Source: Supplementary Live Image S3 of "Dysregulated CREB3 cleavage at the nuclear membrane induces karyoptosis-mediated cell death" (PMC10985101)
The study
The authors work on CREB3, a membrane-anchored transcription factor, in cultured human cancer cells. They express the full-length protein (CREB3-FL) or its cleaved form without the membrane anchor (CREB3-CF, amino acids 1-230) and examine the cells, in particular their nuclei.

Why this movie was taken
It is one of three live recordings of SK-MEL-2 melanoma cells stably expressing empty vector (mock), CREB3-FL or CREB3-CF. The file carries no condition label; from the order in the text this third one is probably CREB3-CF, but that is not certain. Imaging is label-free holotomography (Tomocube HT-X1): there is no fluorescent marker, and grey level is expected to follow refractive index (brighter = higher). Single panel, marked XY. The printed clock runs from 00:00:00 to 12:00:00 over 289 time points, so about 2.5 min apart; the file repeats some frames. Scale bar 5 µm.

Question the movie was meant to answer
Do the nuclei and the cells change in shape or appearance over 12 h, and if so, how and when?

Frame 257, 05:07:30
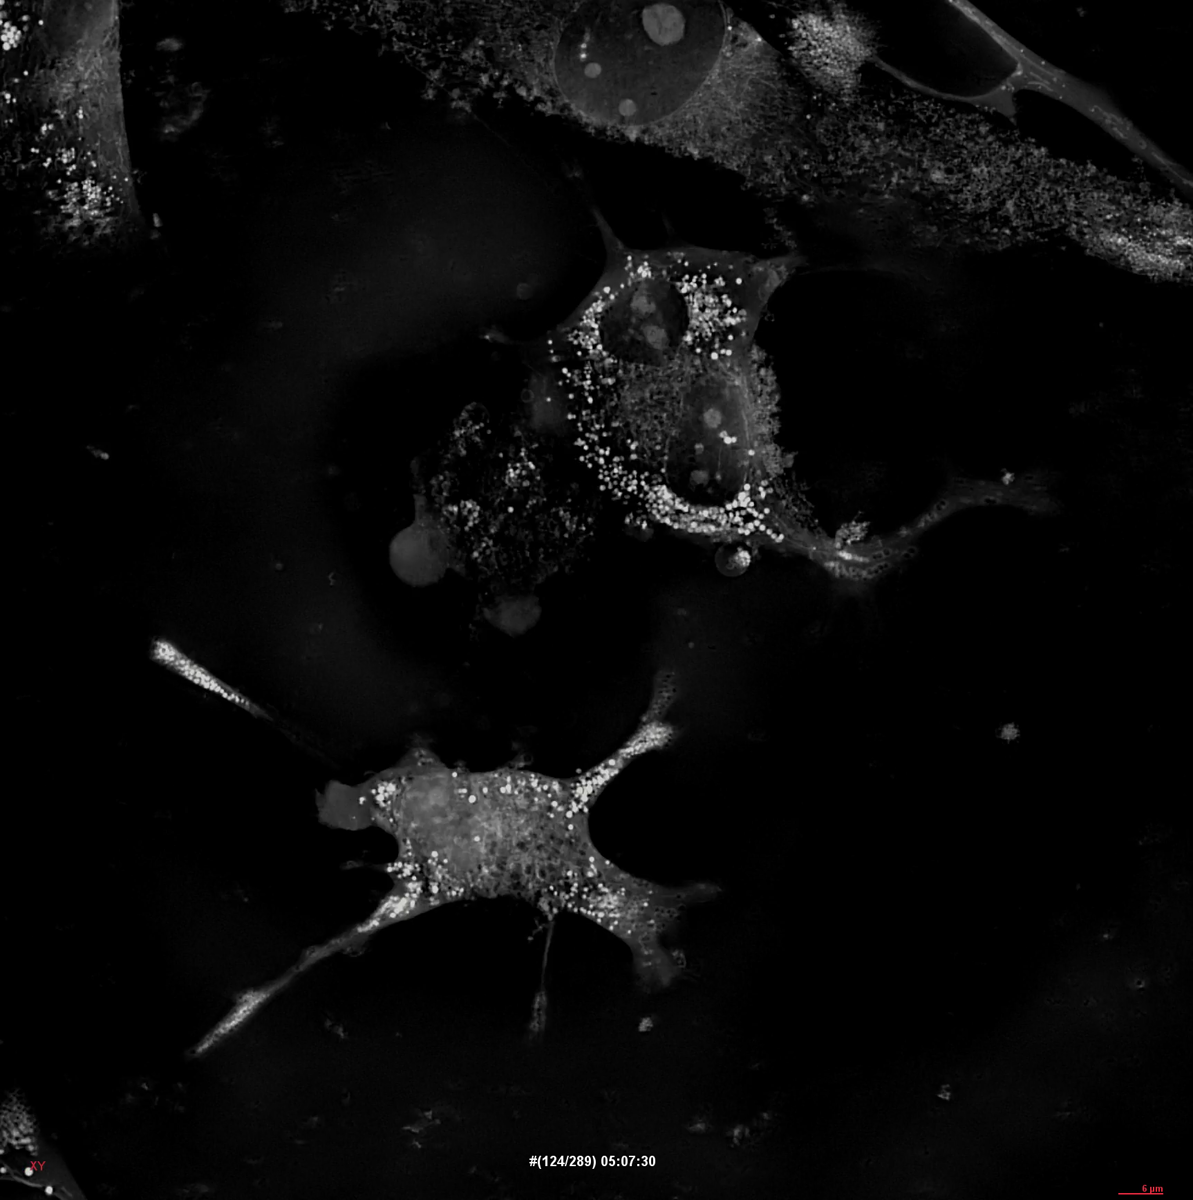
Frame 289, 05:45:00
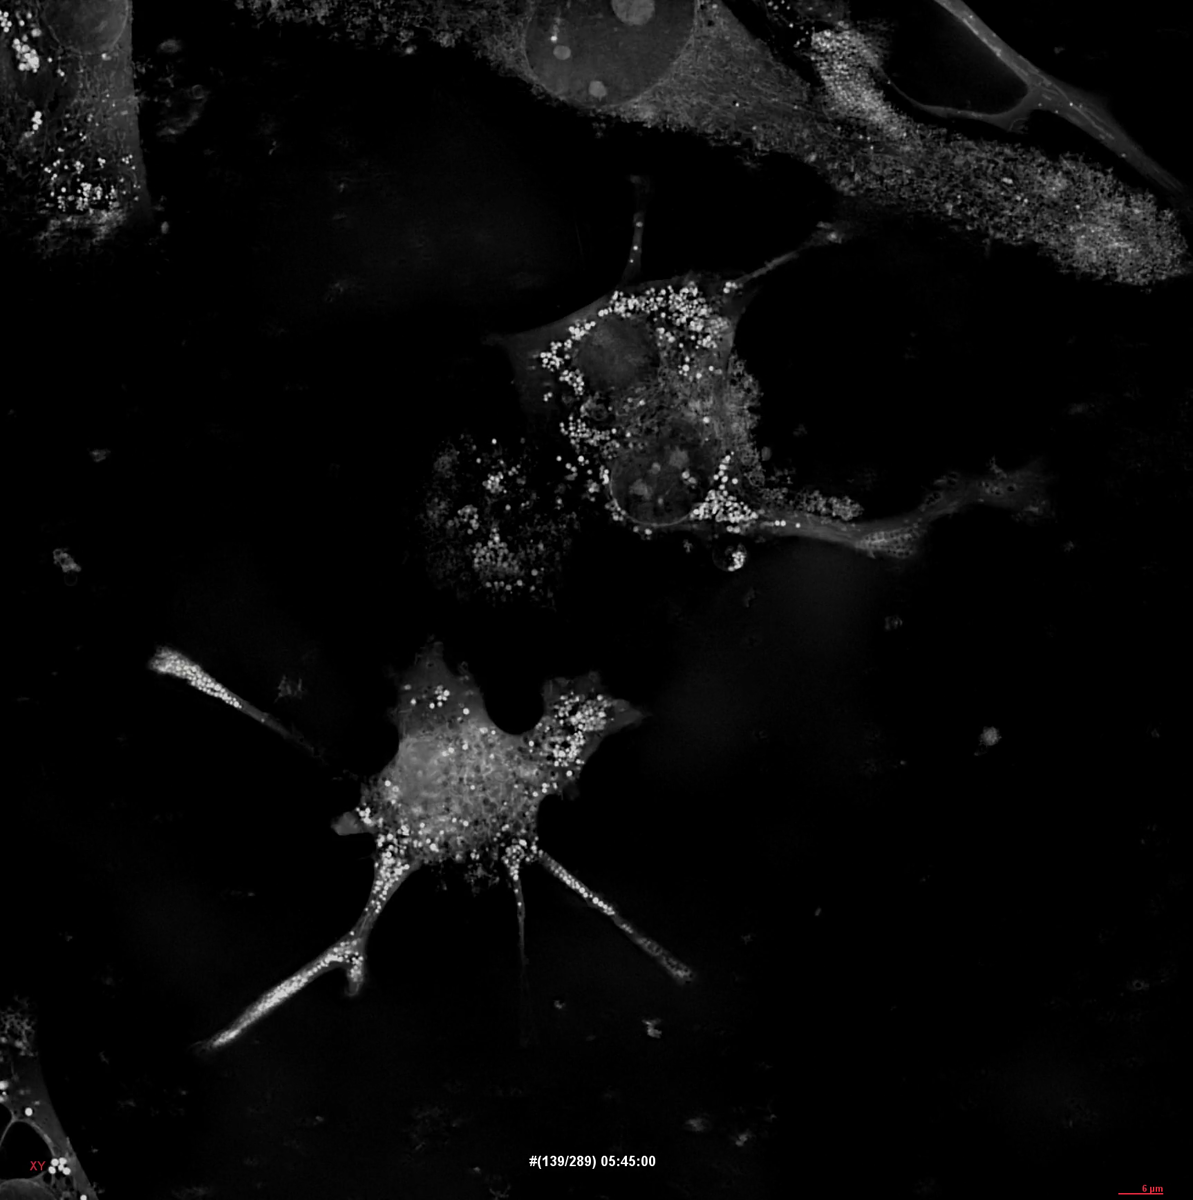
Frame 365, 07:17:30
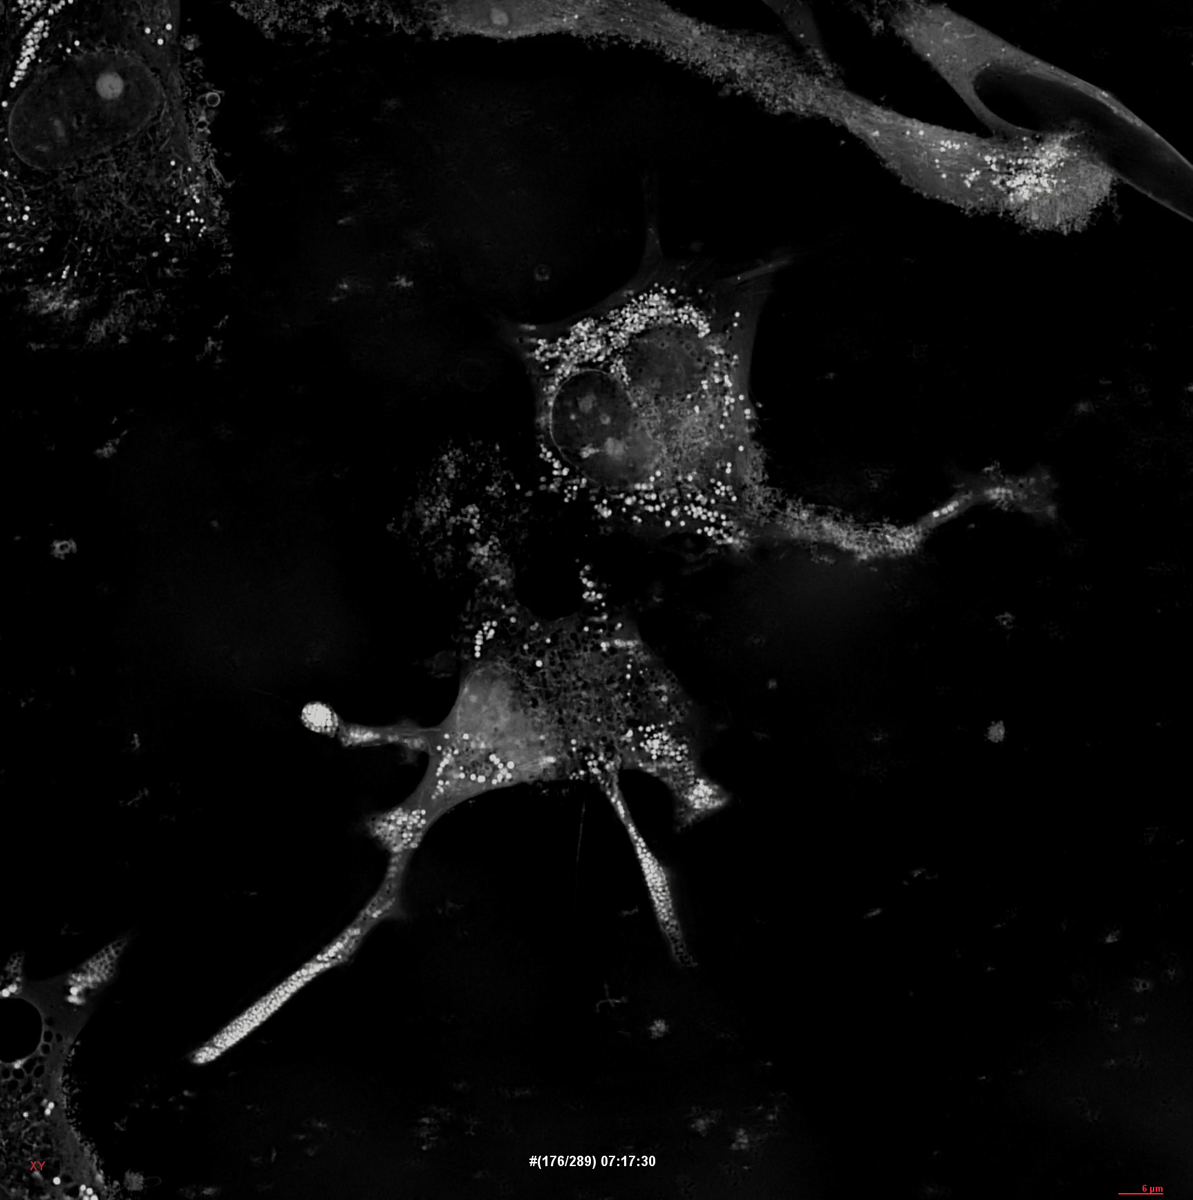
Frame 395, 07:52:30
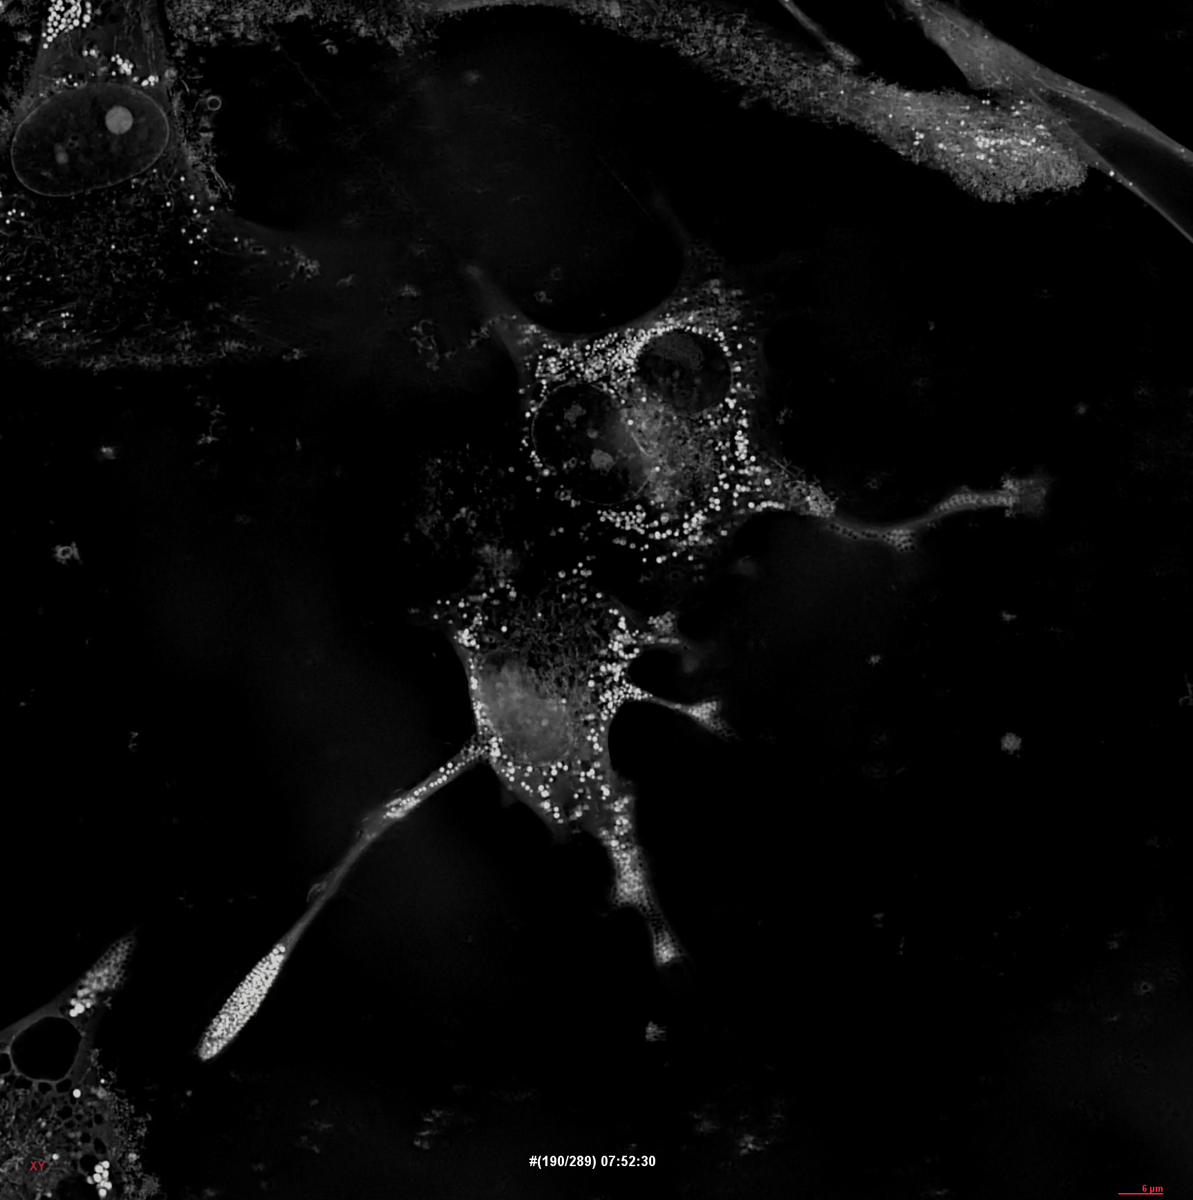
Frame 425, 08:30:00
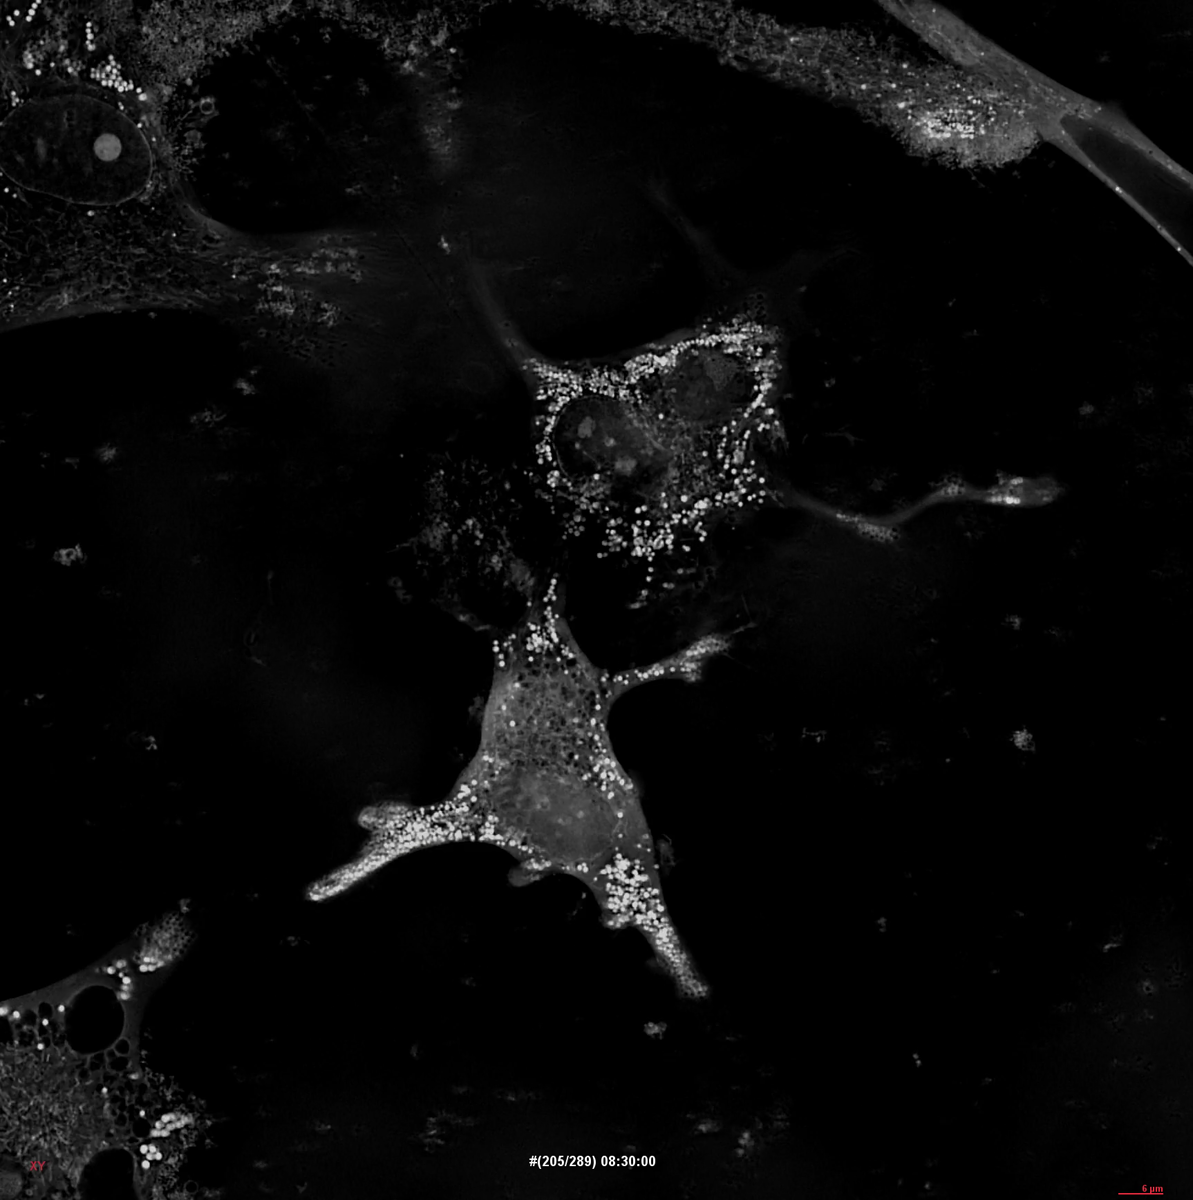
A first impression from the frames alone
No nuclear remnant is recognisable after lysis. Seen: once contents are lost (05:07, 09:50), both remains show granules and pale balloons but no oval outline, nucleolus or compact chromatin mass in this plane, and none appears later. Established: a ruptured necrotic cell often leaves a nuclear ghost, and an apoptotic one leaves condensed fragments. Inference: the nucleus may have disintegrated before or with the plasma membrane, swollen to near the index of medium, or lie out of plane. This bears directly on any proposed nuclear-rupture death, and the notes say only that no nucleus is traceable.

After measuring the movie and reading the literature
Burst cells leave granules, no visible nucleus
Two cells in this label-free movie suddenly lose their contents and leave clusters of granules with no recognisable nucleus, which rules out a nucleus of unchanged density in the plane shown but not a thinned-out one or one at another depth.

What is untested comes first. The movie has no DNA, lamin or membrane-integrity marker and shows a single plane, so it cannot say what became of the nuclei. A comparison with mock remains was tried and failed.

The observation itself holds, in 2 of 2 lysed CREB3-CF cells. The central cell blebs, contracts, turns very bright and loses most of its signal within one 2.5-minute step at frames 255-257 (mean grey 71 to 14). The two-lobed cell follows at frames 489-496. Both leave granules and fading balloons, with no outline, nucleolus or compact mass in any frame viewed. With a measure that ignores granules, four living nuclei fill 50-100% of their ellipse and the remains 2-14%. Plain mean grey does not separate them, and the patch in the central remains grows slightly with time.

How strong is this absence? I pasted the dying cells' own earlier nuclei into the remains. At full density they are found. At half density they are found if no grey is lost below the black floor, but become marginal once 10 grey levels are lost; at 30% they can vanish. More than half of a typical frame is pure black, and these nuclei were already near that floor while alive. So an undiluted nucleus in this plane and a large condensed lump are excluded; a leaky ghost or a nucleus at another depth is not. A blebbing CREB3-FL daughter briefly shows only granules and balloons, then reappears whole, a warning about single planes, though here nothing returns for hours.

Controls: one mock cell probably lyses with the same balloons at frames 336-342. A neighbour covers the site and the measure stays high there at first, so I make no claim about its nucleus. In CREB3-FL, the five sudden drops inspected were division, recovery or movement. With two CREB3-CF events and one probable mock event, no rate or CREB3-CF effect can be inferred.

The source paper already uses this central cell: Fig. 3e shows the remains and the text calls it explosive nuclear rupture followed by engulfment. Granules remain until the last frame, which does not fit complete engulfment. Sudden mass loss with blebs is known from lytic death (PMC6994697), and nucleoplasm is normally less dense than cytoplasm (PMC7732746).

Most likely, about 65%, this is whole-cell lysis with a diluted or displaced nucleus below display contrast. True nuclear dissolution, under 20%, stays open.

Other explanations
1. True nuclear disintegration before or with membrane rupture (the authors' karyoptosis). For: 2 of 2 remains lack envelope, nucleolus and compact mass, and full-density versions of the same nuclei would be found. Against: no nuclear marker; the earlier fading coincides with contraction and brightening, which also blurs the nucleus in a contracting mock cell. About 18%.

2. Intact nucleus out of plane. For: one XY plane; in S2 a blebbing daughter briefly shows only granules and balloons and then reappears whole (frames 259-280), so this look can come from a changed plane. Against: here nothing reappears for about 7 h (central) or 2 h (two-lobed), and the nuclei were in this plane before contraction. About 12% as sole cause.

3. Apoptotic condensation and fragments. Against: no compact body (0-11 against 102 for a nucleolus); caspase blots are negative in the paper (Fig. 4d). Small fragments could hide among granules. About 5%.

4. Pure display artefact. The floor limits the test, but the lysis and the granules are real; included in the best explanation.

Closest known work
Nearest: PMC10985101 (opened, source). Same cell and event, shown in Fig. 3e and read as nuclear explosion. Left as new: only a second cell with the same outcome, a measured detection limit, and a probable mock lysis.

PMC6994697 (opened, passages): quantitative phase imaging of lytic death with blebs, swelling and steep mass loss; same whole-cell signature, with Hoechst and PI for nuclei.

PMC7732746 (opened, passages): nucleoplasm less dense than cytoplasm; explains nuclei near the black floor. Living cells only in the passages read.

PMC12652670 (opened, passages): karyoptosis review; nuclear rupture, no remnant analysis found.

PMC13303863 (opened, passages): karyoptosis in proteotoxic stress, slow lamin B1 loss and vesicle expulsion; different time course, with markers.

PMC11174527 (opened, passages): holographic tomography of apoptosis, autophagy, ferroptosis; no post-lysis nuclear loss found.

PMC10657445 (abstract only): NINJ1 in membrane permeabilisation.

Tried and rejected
Mock remnant claim withdrawn: the measure gives 58-59% patches at frames 343-352 because a neighbour overlaps. Elliptical rim detector failed its positive control (granules 0.43-0.54, living nuclei 0.43-0.44). First injection test used a nucleus brighter than the dying ones; repeated with their own nuclei. Temporal median of the two-lobed remains was unusable (registration shifts about 72 px). Aborted mitosis as cause of the central rounding: no chromosome bars resolved in a saturated cell, neither shown nor excluded. The largest mock drop (frames 255-257) is a dividing cell, not lysis.

